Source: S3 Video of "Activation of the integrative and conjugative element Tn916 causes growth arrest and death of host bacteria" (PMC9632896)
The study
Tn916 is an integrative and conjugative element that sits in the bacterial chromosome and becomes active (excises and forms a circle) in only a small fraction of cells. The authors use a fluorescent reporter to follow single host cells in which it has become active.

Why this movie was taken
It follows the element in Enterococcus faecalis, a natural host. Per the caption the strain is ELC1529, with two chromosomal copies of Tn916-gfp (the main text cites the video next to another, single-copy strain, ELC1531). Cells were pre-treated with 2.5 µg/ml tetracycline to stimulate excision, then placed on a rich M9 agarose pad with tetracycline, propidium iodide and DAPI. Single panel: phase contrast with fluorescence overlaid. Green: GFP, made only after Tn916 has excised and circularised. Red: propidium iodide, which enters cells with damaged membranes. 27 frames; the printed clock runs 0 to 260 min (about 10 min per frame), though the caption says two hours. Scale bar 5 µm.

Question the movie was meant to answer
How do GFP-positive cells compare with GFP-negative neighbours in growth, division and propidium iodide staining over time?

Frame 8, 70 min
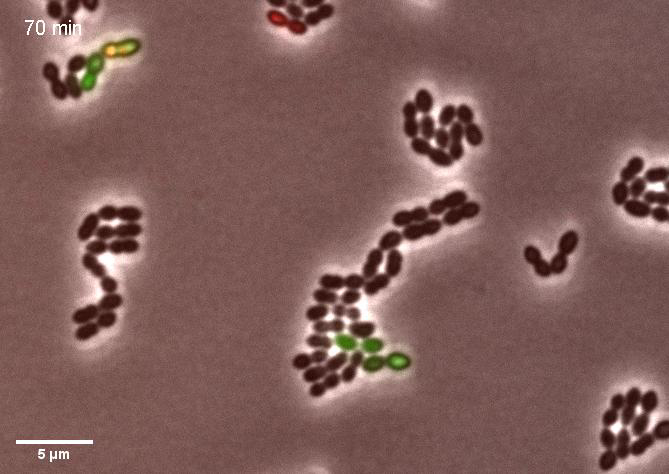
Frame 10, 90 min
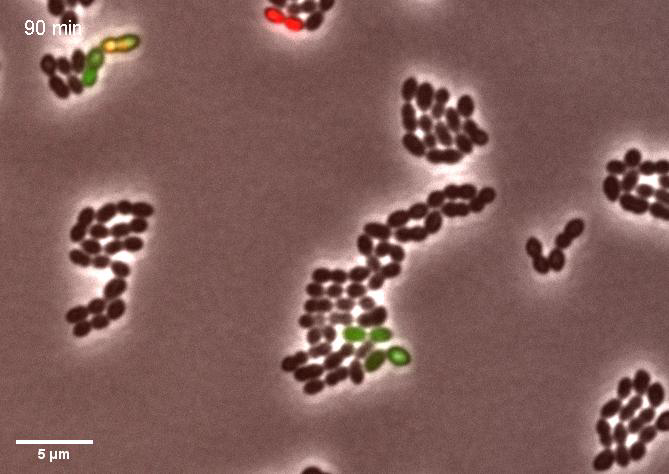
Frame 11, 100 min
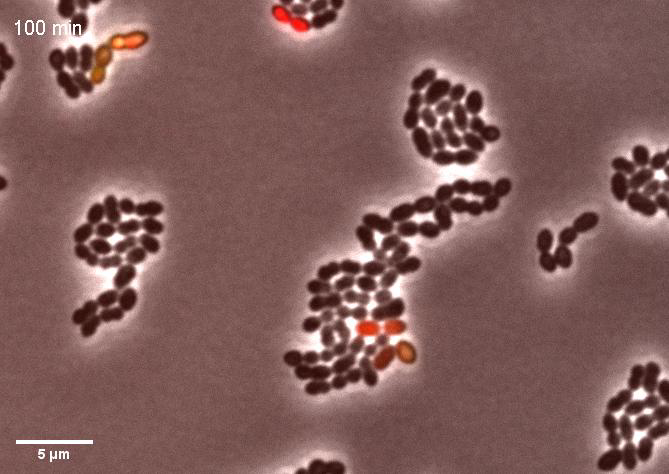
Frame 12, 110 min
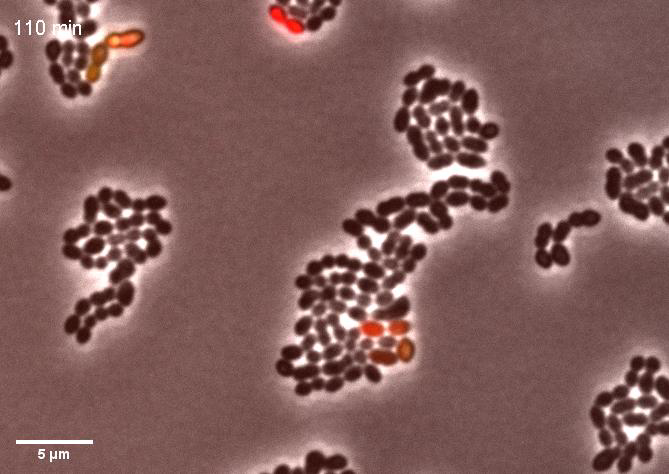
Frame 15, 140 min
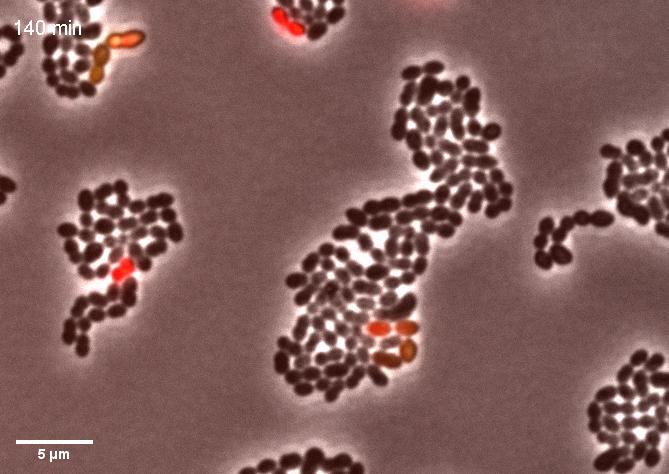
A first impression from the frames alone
All active-element hosts switch from GFP to dye-channel signal within one 10 min interval, in two unconnected groups. Seen: between 90 and 100 min the central four and the dimmer pair of the other chain, long undivided and without clear dye, all gain dye-channel signal and lose GFP. The brightest pair shifts the same way. GFP-negative cells and the already dead pair do not change. Outlines stay intact, and the new state persists. Independent membrane failures in separate lineages should not coincide like this. Inference: either a shared trigger (oxygen depletion, light dose, medium change) tips every vulnerable host at once, or GFP itself is light-converted to a longer-wavelength form at low oxygen (notes cite PMC7405548). If the second is right, dye-channel signal in GFP-positive cells overstates death here.

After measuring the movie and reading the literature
Green cells turn red in one step
Six of six green cells that had shown almost no red, in two separate chains, turned strongly red and lost part of their green within the same ten minutes; the cause is untested, but the green protein itself turning red is somewhat likelier than six simultaneous deaths.

No test in this file can settle the cause. A dye-free repeat, a strain with constant GFP and no Tn916, an oxygen control, and raw channels are all missing, so what follows separates what is seen from what is guessed.

Seen: in Enterococcus faecalis, hosts of an excised Tn916 glow green, and the authors score later red as death. Between 90 and 100 min, six of six green cells that had almost no red turn strongly red in one step and lose 41-75% of their green. They lie in two unconnected chains. The two brightest cells differ: one was already reddening and steps further, the other was red from the start and shows no clear switch. So the step holds for seven of eight, and for two chains in one movie. GFP-negative neighbours and background do not redden and focus is steady.

The best guess, at about one in two, is that the green protein itself turned red as oxygen ran out. Low-oxygen reddening of GFP was first described in bacteria, as PMC7405548 recounts. Here, cells that gained more red lost more green (r 0.95 in the six; 0.85 after removing a uniform dimming), and outlines stay in place without the red cloud seen around a lysing cell in S1. The oxygen fall is not measured.

Several measurements go against it. Starting green does not significantly predict red gained (r 0.73, p=0.10). The already red cell still had green to convert but gained little, as real dye uptake would predict. Its green loss, 28%, is no more than a 26% dip in background green, so I no longer count it as evidence. Another green dip, at frame 6, came without a switch. The dye-only cells are partly at the display ceiling and cannot exclude a change of settings. In Fig 8A the single-copy strain keeps green cells at 2 h, one beside a reddish-yellow cell, and S2 shows staggered reddening.

Two rivals therefore stay open: a joint, real membrane failure (about one in four) and a change in acquisition or display (about one in five). Unequal green loss and unchanged background red speak against a simple gain change, not against a nonlinear one.

What is left as new is small: one synchronous step, not described in the passages read, that falls inside the paper's two-hour scoring window. If these or similar cells were among the 45 scored, the 98% dye-positive figure for the two-copy strain could be too high; whether they were is unknown. The paper's finding of reduced division does not rest on the red signal.

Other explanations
1. Real, synchronous membrane failure from a shared trigger (oxygen, light dose, acid), with green lost by leakage or quenching: about 25%. For: the dye's ordinary meaning; A0 and A1 redden earlier; A1, already red, gains little, as expected if it was already permeable; larger cells or more damaged ones could lose more green and gain more red, so the correlation does not exclude it. Against: simultaneity in two unconnected chains, intact outlines.
2. Acquisition or display change at frame 11, with more GFP bleed into the red channel and lower green: about 20%. For: exact timing, persistence, background green down about 26%, an earlier global green dip at frame 6, dye-only cells at the display ceiling. Against: background and GFP-negative red do not rise; green kept ranges from 25 to 72% and red gain per starting green from 0.26 to 1.36, so no single linear gain or bleed factor fits. A nonlinear display is not excluded.
3. Independent deaths that coincide, or a mixture of the above: about 5%.

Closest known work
Nearest, opened: PMC7405548, EGFP turns orange/red under blue light at low oxygen with reductants, citing Elowitz 1997 in bacteria. Same: green protein gives stable red product. Differs: purified EGFP, deliberate conversion, no viability dye. Elowitz 1997 itself was not opened.
PMC4575167, opened: GCaMP conversion in HEK293 cells is enhanced at low oxygen and stable, with no observable difference in death. Differs: mammalian cells, other protein.
PMC4243816, opened in part: eGFP with propidium iodide as a bacterial viability assay; no conversion in the passages read.
Not opened: PMC4493561 (GFP redding in vivo), PMC6482146 (propidium iodide underestimates viability through extracellular nucleic acid), PMC6812849 and PMC9286271 (ICEclc host fate).
Source: PMC9632896. What is left as new: a single synchronous green-to-red step in ICE-reporter cells, in one movie, that may bear on a published death score. No such report was found in title and abstract searches of open papers.

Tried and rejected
Dropped after re-check: the argument that already red A1 loses green at the same frame, so dye entry is not the cause. Its 28% loss matches the 26% global green dip, and it lost 24% at frame 6 too.
Dropped: the dye-only pair as a gain control (20-23% of red pixels at ceiling).
Dropped: the outer-cell-converts-least pattern as evidence for oxygen; eight cells in two chains cannot establish a gradient.
Focus change or splice: sharpness and colony area rise smoothly.
Single uniform gain on green: ratios 0.25 to 0.72, rejected.
Newly GFP-positive cells after the switch: faint olive cells have green about 10-14 and red about 4-8, but the search hopped between cells and diffuse red lies nearby; not used.
Nucleoid versus whole-cell red: too coarse.

